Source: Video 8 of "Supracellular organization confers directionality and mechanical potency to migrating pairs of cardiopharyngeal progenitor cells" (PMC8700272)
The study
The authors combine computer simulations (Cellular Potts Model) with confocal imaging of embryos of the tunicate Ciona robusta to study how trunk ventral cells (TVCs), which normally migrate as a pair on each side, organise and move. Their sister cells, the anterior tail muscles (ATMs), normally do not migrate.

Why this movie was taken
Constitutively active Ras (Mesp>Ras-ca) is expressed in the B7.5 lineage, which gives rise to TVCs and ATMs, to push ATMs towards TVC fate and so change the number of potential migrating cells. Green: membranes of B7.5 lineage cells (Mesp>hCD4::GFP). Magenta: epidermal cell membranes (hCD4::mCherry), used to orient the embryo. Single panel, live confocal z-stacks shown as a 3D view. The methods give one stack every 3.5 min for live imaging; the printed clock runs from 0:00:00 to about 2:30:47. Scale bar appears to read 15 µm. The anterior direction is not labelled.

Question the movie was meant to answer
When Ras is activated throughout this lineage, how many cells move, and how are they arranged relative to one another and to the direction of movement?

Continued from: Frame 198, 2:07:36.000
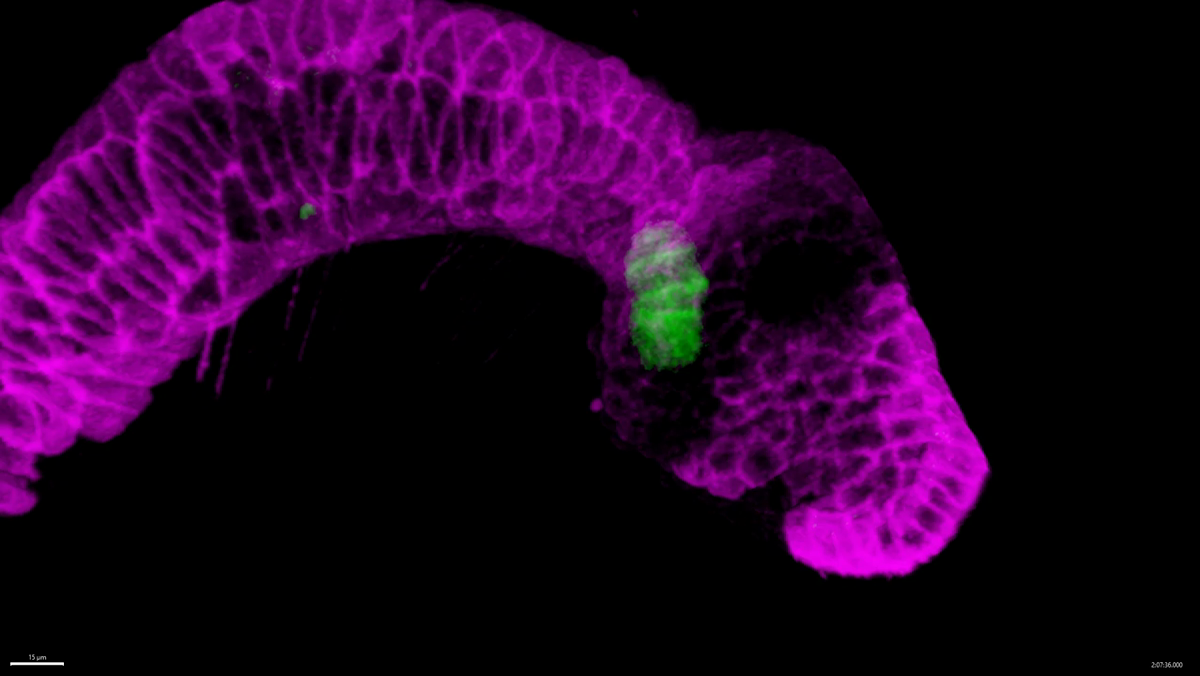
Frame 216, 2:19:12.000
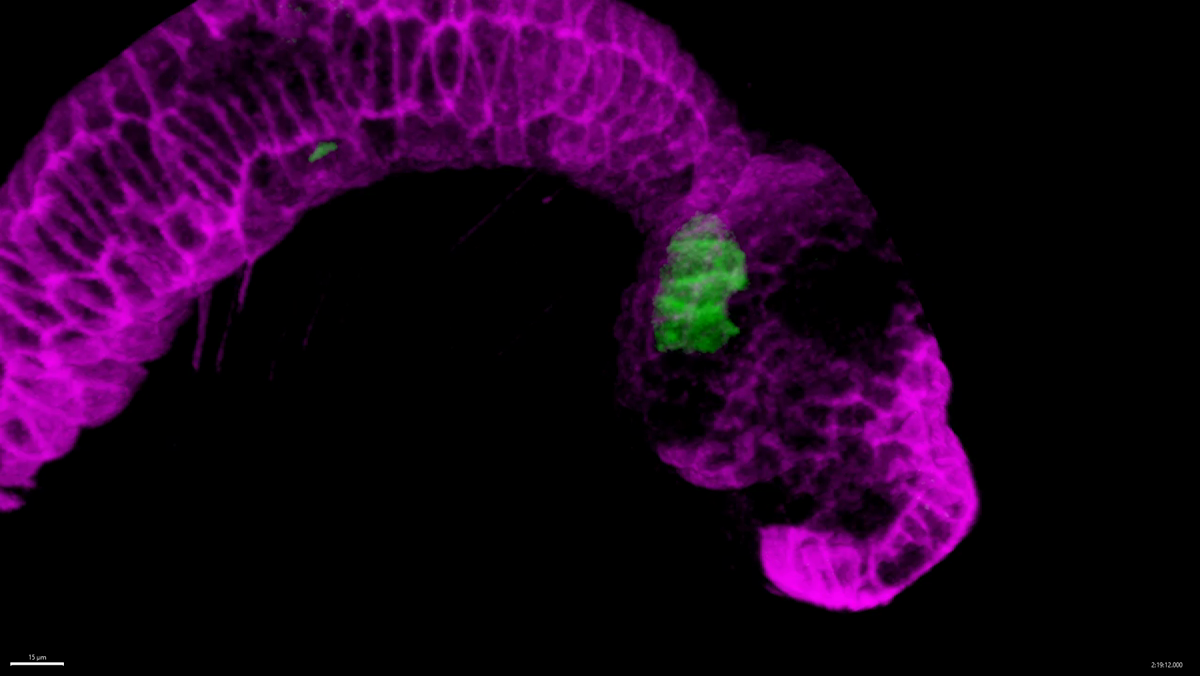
The sisters' shared front forms two forward bulges with a notch between them. The middle cell's lobe and the outer cell's ventral corner each gain about 11 µm in view, while the membrane between them gains only about 6 µm; the notch is clear by about 2:15 and then sharpens. Ras-driven protrusion by two sisters could produce this. So could an obstacle, because epidermal-reporter outlines of neighbouring trunk cells occupy the notch, and the group may be bulging around them.

The rear follows by about 8 µm with the hCD4::GFP-rich contacts intact. Much of the displacement belongs to the embryo's bending: junction epidermis moves forward about 15 µm and 9 µm dorsally, the tail arches about 17 µm dorsally, and the trunk tips roughly another 10° ventrally. Against trunk skin the group gains only 3–4 µm, slower than before. Its row steepens slightly, to almost 60° from the trunk axis, with the middle and outer cells still ahead and the dorsal rear cell about 8 µm behind. The outer cell's ventral end continues to rise about 5 µm even as its corner pushes forward, so that corner may be a local protrusion rather than a reversal of the whole cell. The small reporter-positive body rises with the tail.

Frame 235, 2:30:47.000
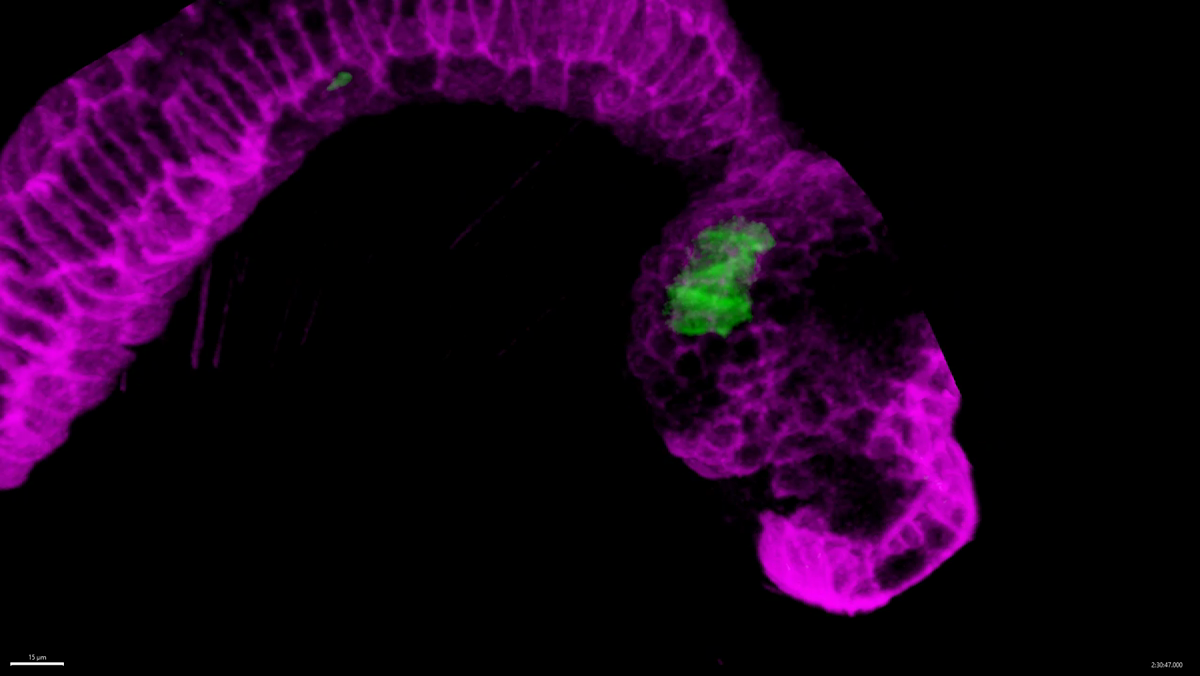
The sisters' uneven front proves short-lived: the gap between the two bulges fills in within about four minutes, which leaves broad, shared protrusion possible but weakens the evidence for two competing fronts. The row then turns more nearly crosswise to the trunk, from about 60° to 70° off its axis, mostly in the last few minutes. Its dorsal end, the former rear cells, swings about 8–11 µm in view and ends in a blunt hook, while the outer cell's ventral end gains only about 3–4 µm and rises about 5 µm dorsally.

The dorsal end does not become the leader. Because the trunk now points steeply ventrally, that swing runs largely across its axis, and along the axis the dorsal end stays some 10 µm behind the middle and outer cells. Net progress over trunk skin is only about 2 µm, too small to trust while the trunk is deforming, so the advance has slowed or stopped.

Each end roughly matches its neighbouring epidermis: the tail–trunk junction shifts about 11 µm as the tail arches nearly 20 µm, whereas the ventral trunk skin moves about 3 µm. Tissue bending could therefore cause much of this turn, with Ras-driven crawling added. About four sisters finish attached, with the outer and middle cells sharing the front.

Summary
In normal *Ciona* embryos, FGF–Ras signalling directs two TVCs per side to migrate as leader and trailer, while their ATM sisters stay in the tail. Here Ras-ca is driven throughout the lineage. About four visible sisters start as a bent, connected group (0:00), then compact and rearrange as the embryo elongates (by 0:42). At 1:01:53 they straddle the tail–trunk junction as an oblique file with two cells abreast at the rear. From about 1:05 the group moves into the presumed trunk, gaining roughly 34 µm on trunk skin by 2:19, about 0.4 µm per minute. The outer cell goes first, with brief protrusions at 1:13–1:21. The rear lags early in the 1:21–1:37 interval, then gains faster than the front, so the group shortens and packs. From about 1:45 the trunk tips ventrally as the tail arches, turning the whole scene; the row looks broadside by 2:07 but stays oblique to the trunk's own axis until the last minutes. The group barely gains after 2:19. The continuous hCD4::GFP interfaces suggest strong adhesion. Tissue bending probably carried the group too, especially late.

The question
The movie answers this partly. About four lineage cells, rather than the usual pair, are displaced together into the trunk, and no intact ATM-like cell is visibly left behind. In the study's control recording, by contrast, a large elongated lineage pair remains in the tail while a small pair lies in the trunk; its Ras-ca recording with marked nuclei also shows four moving in. The cells stay attached as an oblique file, at about 40° to the trunk axis from 1:30 to 1:48, steepening to about 50° at 2:07, almost 60° at 2:19 and about 70° at the end. The outer cell leads at first; it later shares the front with the middle cell, and the former rear pair never overtakes them along the trunk axis. Displacement runs mainly along that axis. The movie does not show that every cell crawls: clear protrusions are few and brief, and junction epidermis moves forward with the rear. The trunk tip leaves the imaged volume after about 1:30, so progress is measured against skin that also deforms, with several micrometres of uncertainty late on. The count is approximate, anterior is inferred, and Ras activity and fate are not reported.

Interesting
A small hCD4::GFP-positive body becomes visible in the tail at about 0:58–1:02, already some 45 µm behind the group. It changes shape and shifts toward the ventral side, and it is never seen detaching from the sisters. It could be a shed fragment, a dying cell or a weakly labelled lineage cell, which would change the count. Confidence in its presence is high, in its identity low. A nuclear lineage reporter with a muscle or death marker would tell.

The group's outline notches near 1:56 and 2:19, then fills in without separation. Cortical tension may be repeatedly opposed by adhesion, or sisters may compete for the front; outlines of trunk cells inside the later notch make an obstacle equally possible. Confidence is moderate to low. Myosin and actin reporters, plus mild cadherin disruption, would test this.

The tail flexes with its ventral side concave while its epidermal cells become narrow along the axis, and threads trail from its ventral surface. Bending is clear, and junction epidermis moves 8–15 µm per interval after 1:37, often as far as the group's rear; how much this transports the sisters is unknown. Calling the threads retraction fibres is a guess. Tracking epidermal and lineage nuclei together, with notochord contractility inhibited, could separate carriage from crawling.

